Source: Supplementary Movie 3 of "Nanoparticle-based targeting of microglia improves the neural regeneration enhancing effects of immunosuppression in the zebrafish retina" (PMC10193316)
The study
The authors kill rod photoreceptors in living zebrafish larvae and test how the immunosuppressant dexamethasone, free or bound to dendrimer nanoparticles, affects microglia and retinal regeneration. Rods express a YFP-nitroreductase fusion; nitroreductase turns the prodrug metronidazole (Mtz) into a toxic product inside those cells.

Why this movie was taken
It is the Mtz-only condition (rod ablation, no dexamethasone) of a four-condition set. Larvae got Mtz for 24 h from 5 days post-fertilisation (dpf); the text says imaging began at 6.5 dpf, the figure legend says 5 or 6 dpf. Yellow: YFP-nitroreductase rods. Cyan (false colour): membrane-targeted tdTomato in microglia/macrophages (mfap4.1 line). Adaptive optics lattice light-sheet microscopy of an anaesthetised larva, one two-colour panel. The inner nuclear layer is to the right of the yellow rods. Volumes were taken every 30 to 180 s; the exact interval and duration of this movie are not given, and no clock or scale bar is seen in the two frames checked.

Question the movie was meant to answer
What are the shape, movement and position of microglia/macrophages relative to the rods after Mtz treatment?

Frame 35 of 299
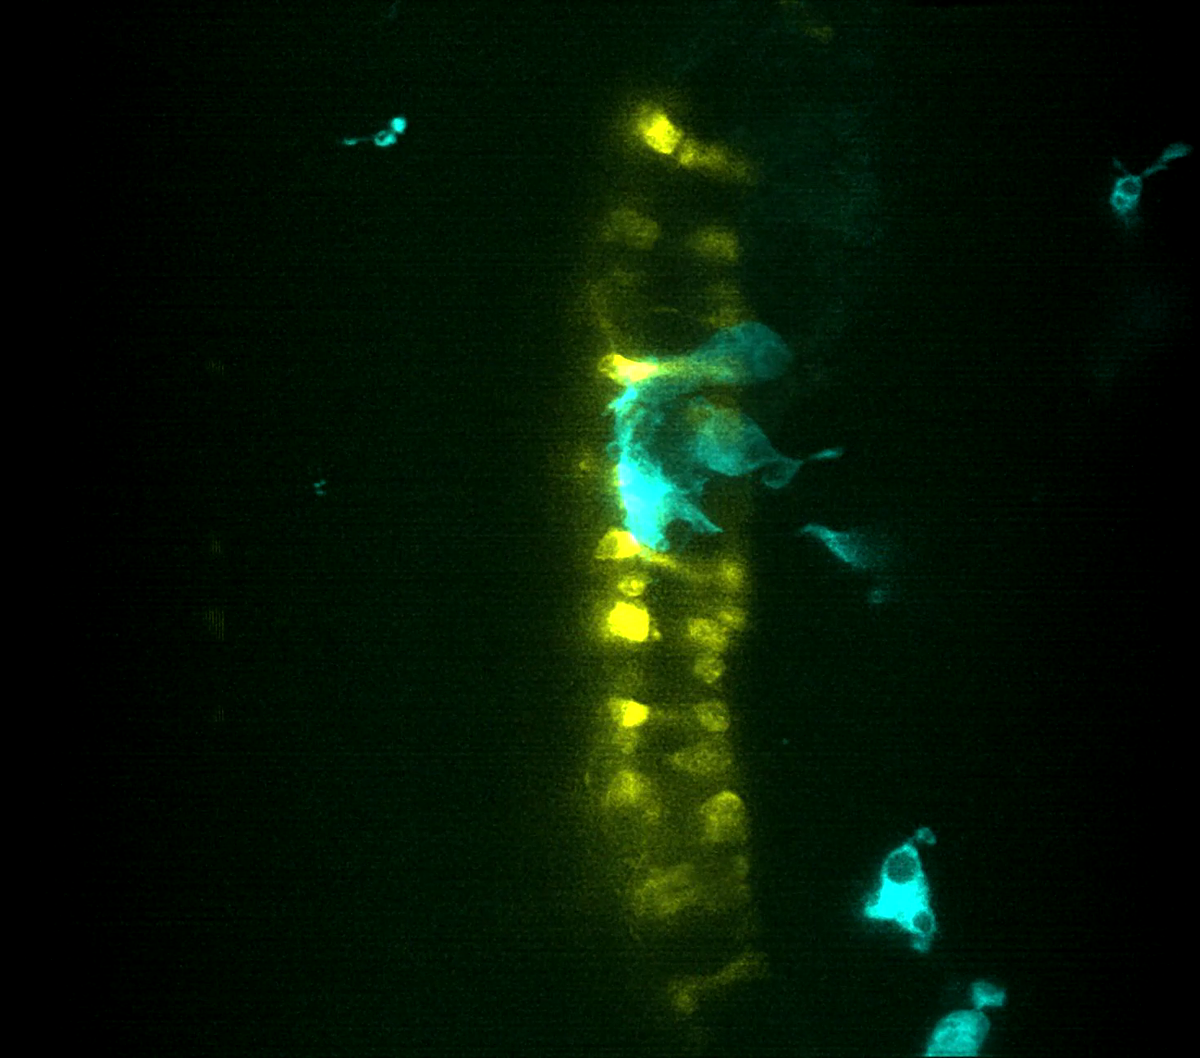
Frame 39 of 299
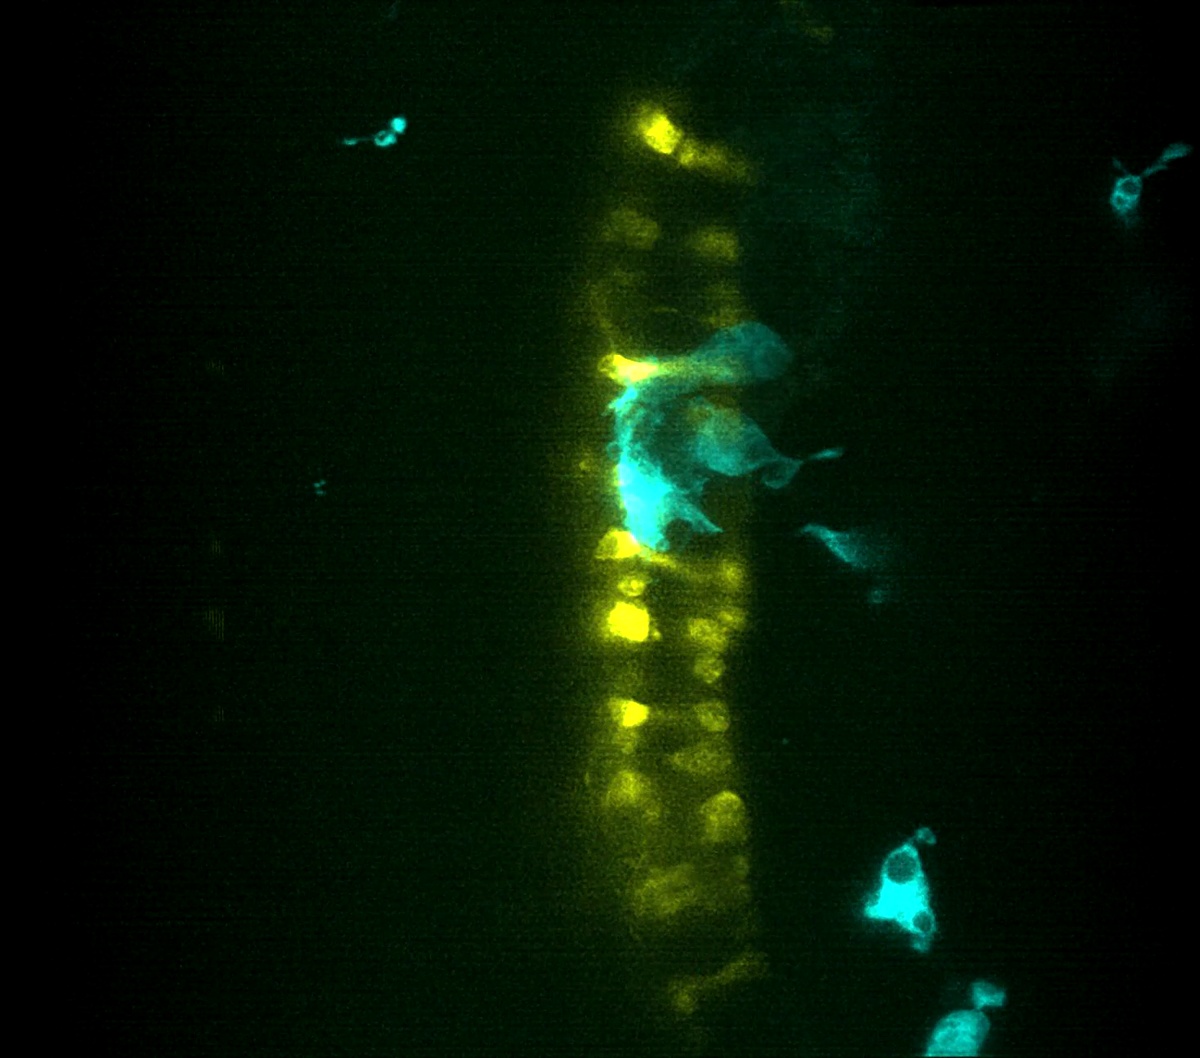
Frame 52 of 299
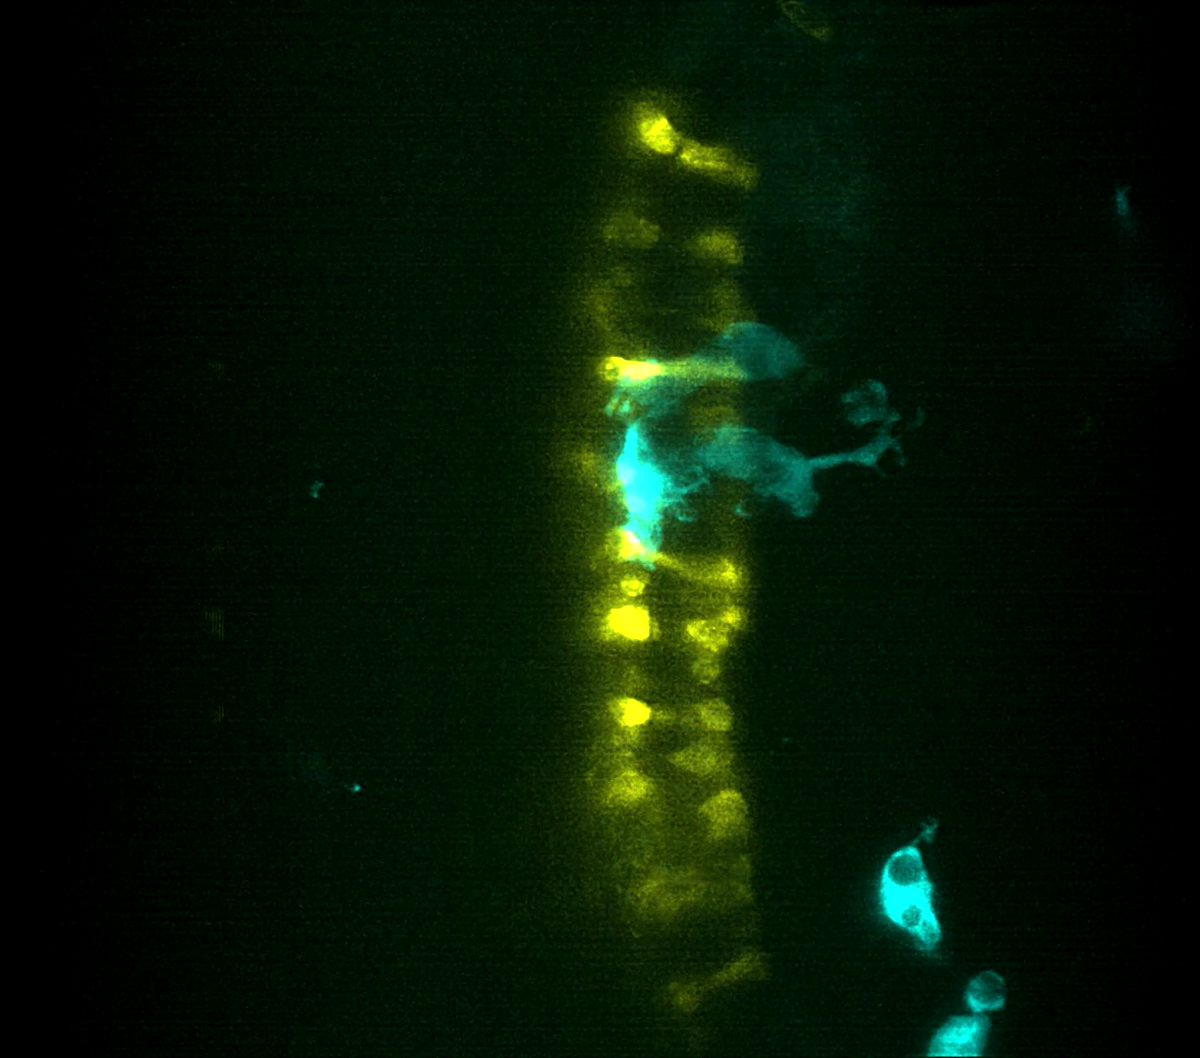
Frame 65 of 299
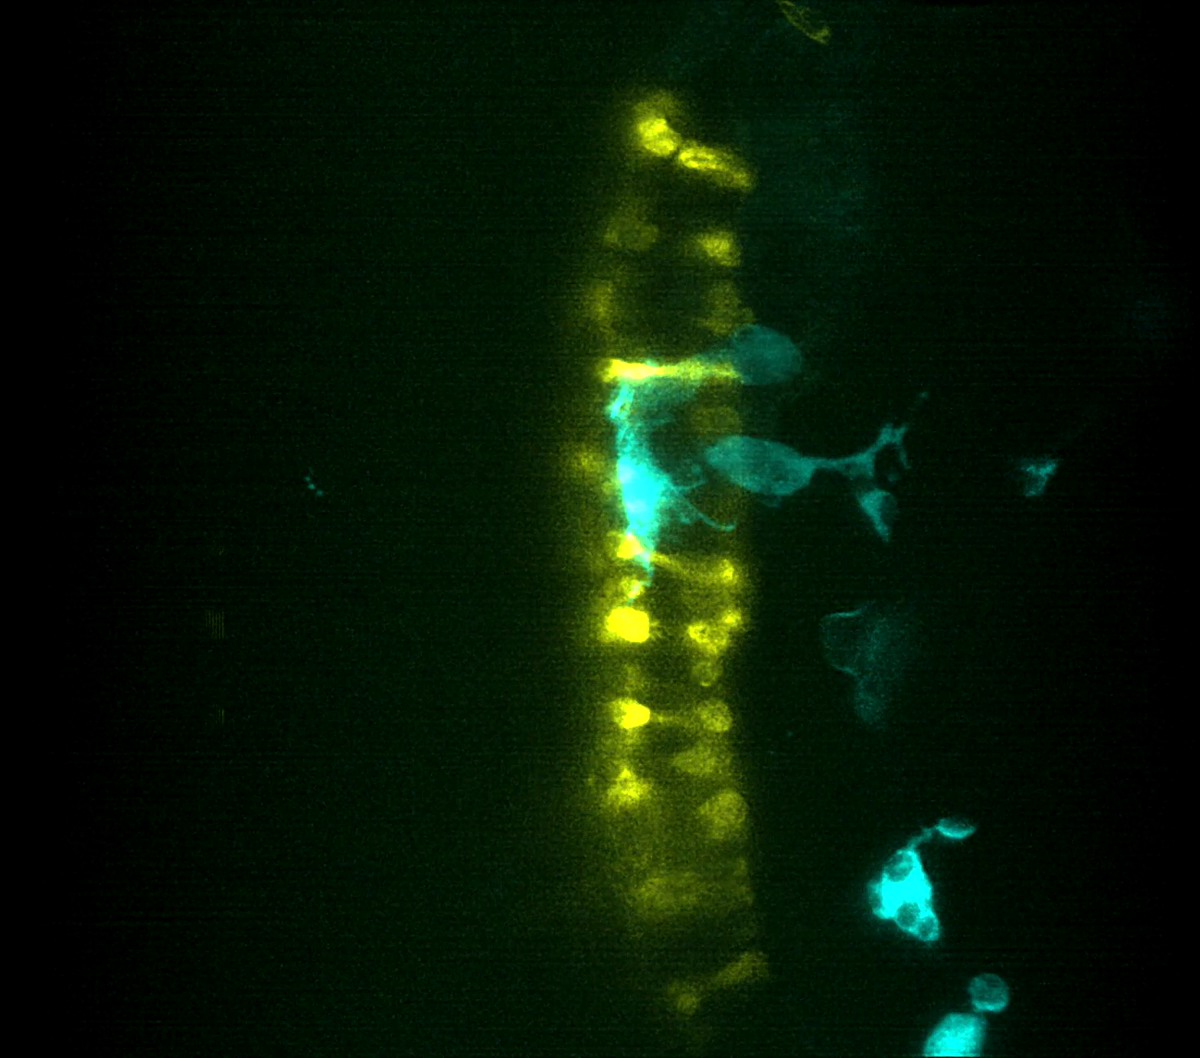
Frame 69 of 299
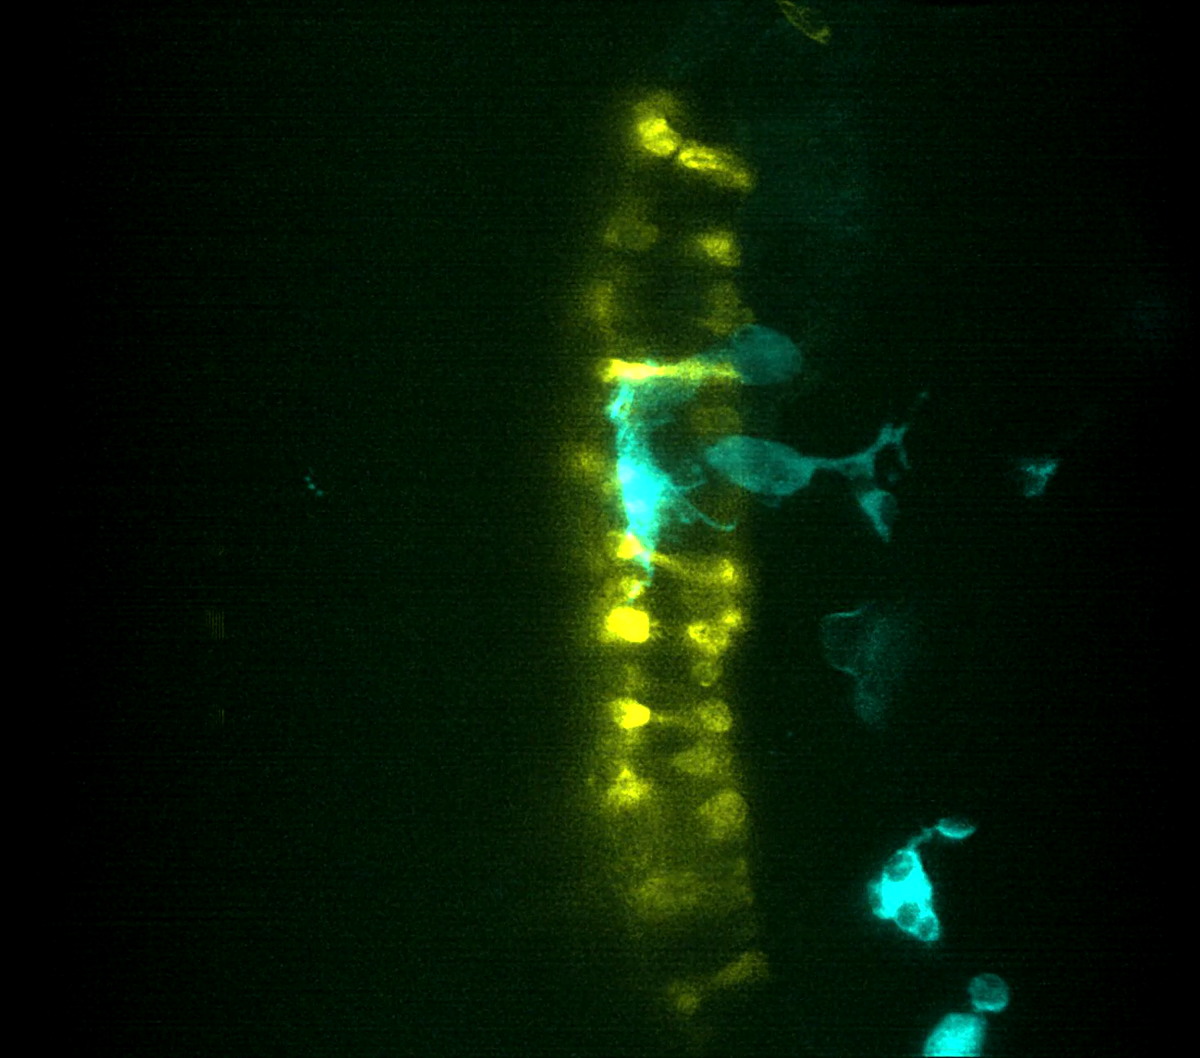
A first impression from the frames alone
A complete rod in prolonged phagocyte contact breaks up gradually into end pieces. Seen: this rod appears as a strong continuous YFP bar from outer clump to inner edge (roughly 35-69), dims (77-103), and is later discontinuous, with weaker outer and inner pieces (from about 120). Labelled membrane from two phagocytes lies at or along it throughout. Inference: it is the strongest candidate here for slow piecemeal removal (trogocytosis-like) rather than whole-cell engulfment. Alternatives are independent degeneration, or a section drifting off the rod, since other rods move into view during the movie.

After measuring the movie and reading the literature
Apparent rod break-up is probably a moving section
One rod that seems to be nibbled into two end pieces beside microglia more likely passes obliquely through a slowly shifting imaging plane, because its inner half appears late and it ends in a normal rod's dumbbell shape, although signal loss was more frequent at spots touching microglia and the deciding 3D test cannot be run.

The deciding test, integrating YFP through the rod's full depth, cannot be run on this flat movie, and a contact count came out partly against my reading. The conclusion is therefore a weighing, about one rod in one movie.

The first reader saw a rod between two phagocytes go from a bar to two end pieces and suggested piecemeal removal. The change in appearance is real. The file holds 72 distinct volumes, each repeated about four times. The rod begins as a bright outer clump; its inner half is near 45-50 up to frame 39 and reaches 129 by frame 73. The middle peaks at volume 17 and the inner part at 19. A rod being eaten should not first gain an inner half; a tilted rod crossing an optical section should.

The end 'pieces' look like normal anatomy. Untreated rods have the same dumbbell: ellipsoid, thin neck, hollow cell body. The target's inner lobe widens from 20 to 28 pixels although it dims. Its neck stays above rod-free background through frame 206 and becomes undecidable after about frame 250.

Other rods give a mixed answer. Necks lost at least half their peak signal in 3 of 4 cyan-free rods, 1 of 1 briefly touched and 2 of 2 in contact; the loss was deepest in the target (86%), then the cyan-free top rod (71%, peaking in the same block). Of 31 cyan-free spots 27 brightened, as new parts entered view. But only 4 of 31 then fell by 30%, against 5 of 11 long-contact spots (p = 0.038). Removing the target's own two spots gives 3 of 9 (p = 0.32), and contact spots cluster on few rods in one place. Saturation and ringing where cyan is bright may add to apparent loss there.

Rod pattern away from phagocytes decorrelates to about 0.7, against 0.935 in the untreated movie; +Dex and Mtz+Dex reach about 0.8. I favour slow tissue shift through the displayed plane (about 70%, inference), then rod-autonomous degeneration (17%), since Mtz does cause rod death, then contact-linked loss including piecemeal removal (10%). What is seen is a changing section of one rod with lasting cyan overlap; its cause is untested.

The paper already reports lasting contact in this movie and no fragmentation in the Results I read; Fig. 1c shows this rod only before the change. The nearest outside paper opened, in rd10 mice, describes rapid engulfment of rods. Nothing new is established, so the score is low.

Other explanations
A. Rod-autonomous degeneration after Mtz (about 17%). For: ablation raises TUNEL+ cells in the rod layer (Supp. Fig. 1); in-plane signal falls. Against: normal final shape, and an inner half that first appears and widens. Changes in cyan-free rods do not separate this from section shift.
B. Contact-linked loss, including piecemeal removal (about 10%). For: falls are more frequent at long-contact spots (5 of 11 against 4 of 31), and the outer part lost most under cyan. Against: loss is not exclusive to contact; the significance rests on the target's own spots; mid cyan did not change while the neck dimmed; no clear YFP inclusions in the two dim phagocyte regions sampled, though their maxima drift up to 34-36 late, and the bright resident cell was not tested and YFP may quench in acid.
C. Display effects: 8-bit saturation and dark ringing in red at bright cyan edges; a contributor that could itself favour apparent loss at contact sites.
D. Photobleaching alone: rejected, many spots brighten.

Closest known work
PMC10193316 (source, opened): same movie; reports lasting contact of microglia with dying rods, not break-up.
PMC4568951 (opened, passages; nearest outside paper): rd10 mouse live imaging, dynamic contact then rapid engulfment of non-apoptotic rods. Same cell pair; differs in species and in rapid uptake of whole rods.
PMC9837165 (opened, passages): trogocytosis of neurons and glia in the inner plexiform layer of healthy macaque retina, by electron microscopy; no photoreceptors, no time-lapse.
PMC12748171 (opened, retrieved passages only): microglia in chronic light damage in adult zebrafish; nothing comparable there.
PMC10820749 (search abstract only): live zebrafish, Müller glia hand dying cells to microglia; developmental.
Left as new: nothing that this movie establishes; slow piecemeal removal of a rod would be the only new element and is not shown.

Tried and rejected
Photobleaching alone: rejected. In-plane drift: about 7 px, does not explain it. Held frames removed before measurement. First registration of the Mtz+Dex movie was clipped at 40 px; redone (0.80 at end). +Dex ends at 0.79, so only the untreated movie is a clearly stable comparison.
Automated spot counts in the other movies are not used as controls: in +Dex a median fall of 0.85 in cyan-free spots is not believable from the images and suggests failed registration or edge loss; in the untreated movie rods count as 'contact' because YFP shows in the channel used for cyan. For the record, falls of at least 30% were 4 of 7 cyan-free spots in untreated and 13 of 35 in Mtz+Dex, so such falls also occur without cyan contact, and the untreated figure goes against calling that movie wholly stable.
My earlier claim that cyan-free rods change in the same way was too broad; 3 of 31 cyan-free spots show the full rise and fall, so it is narrowed here. The group's 2017 ablation paper was not found by search.

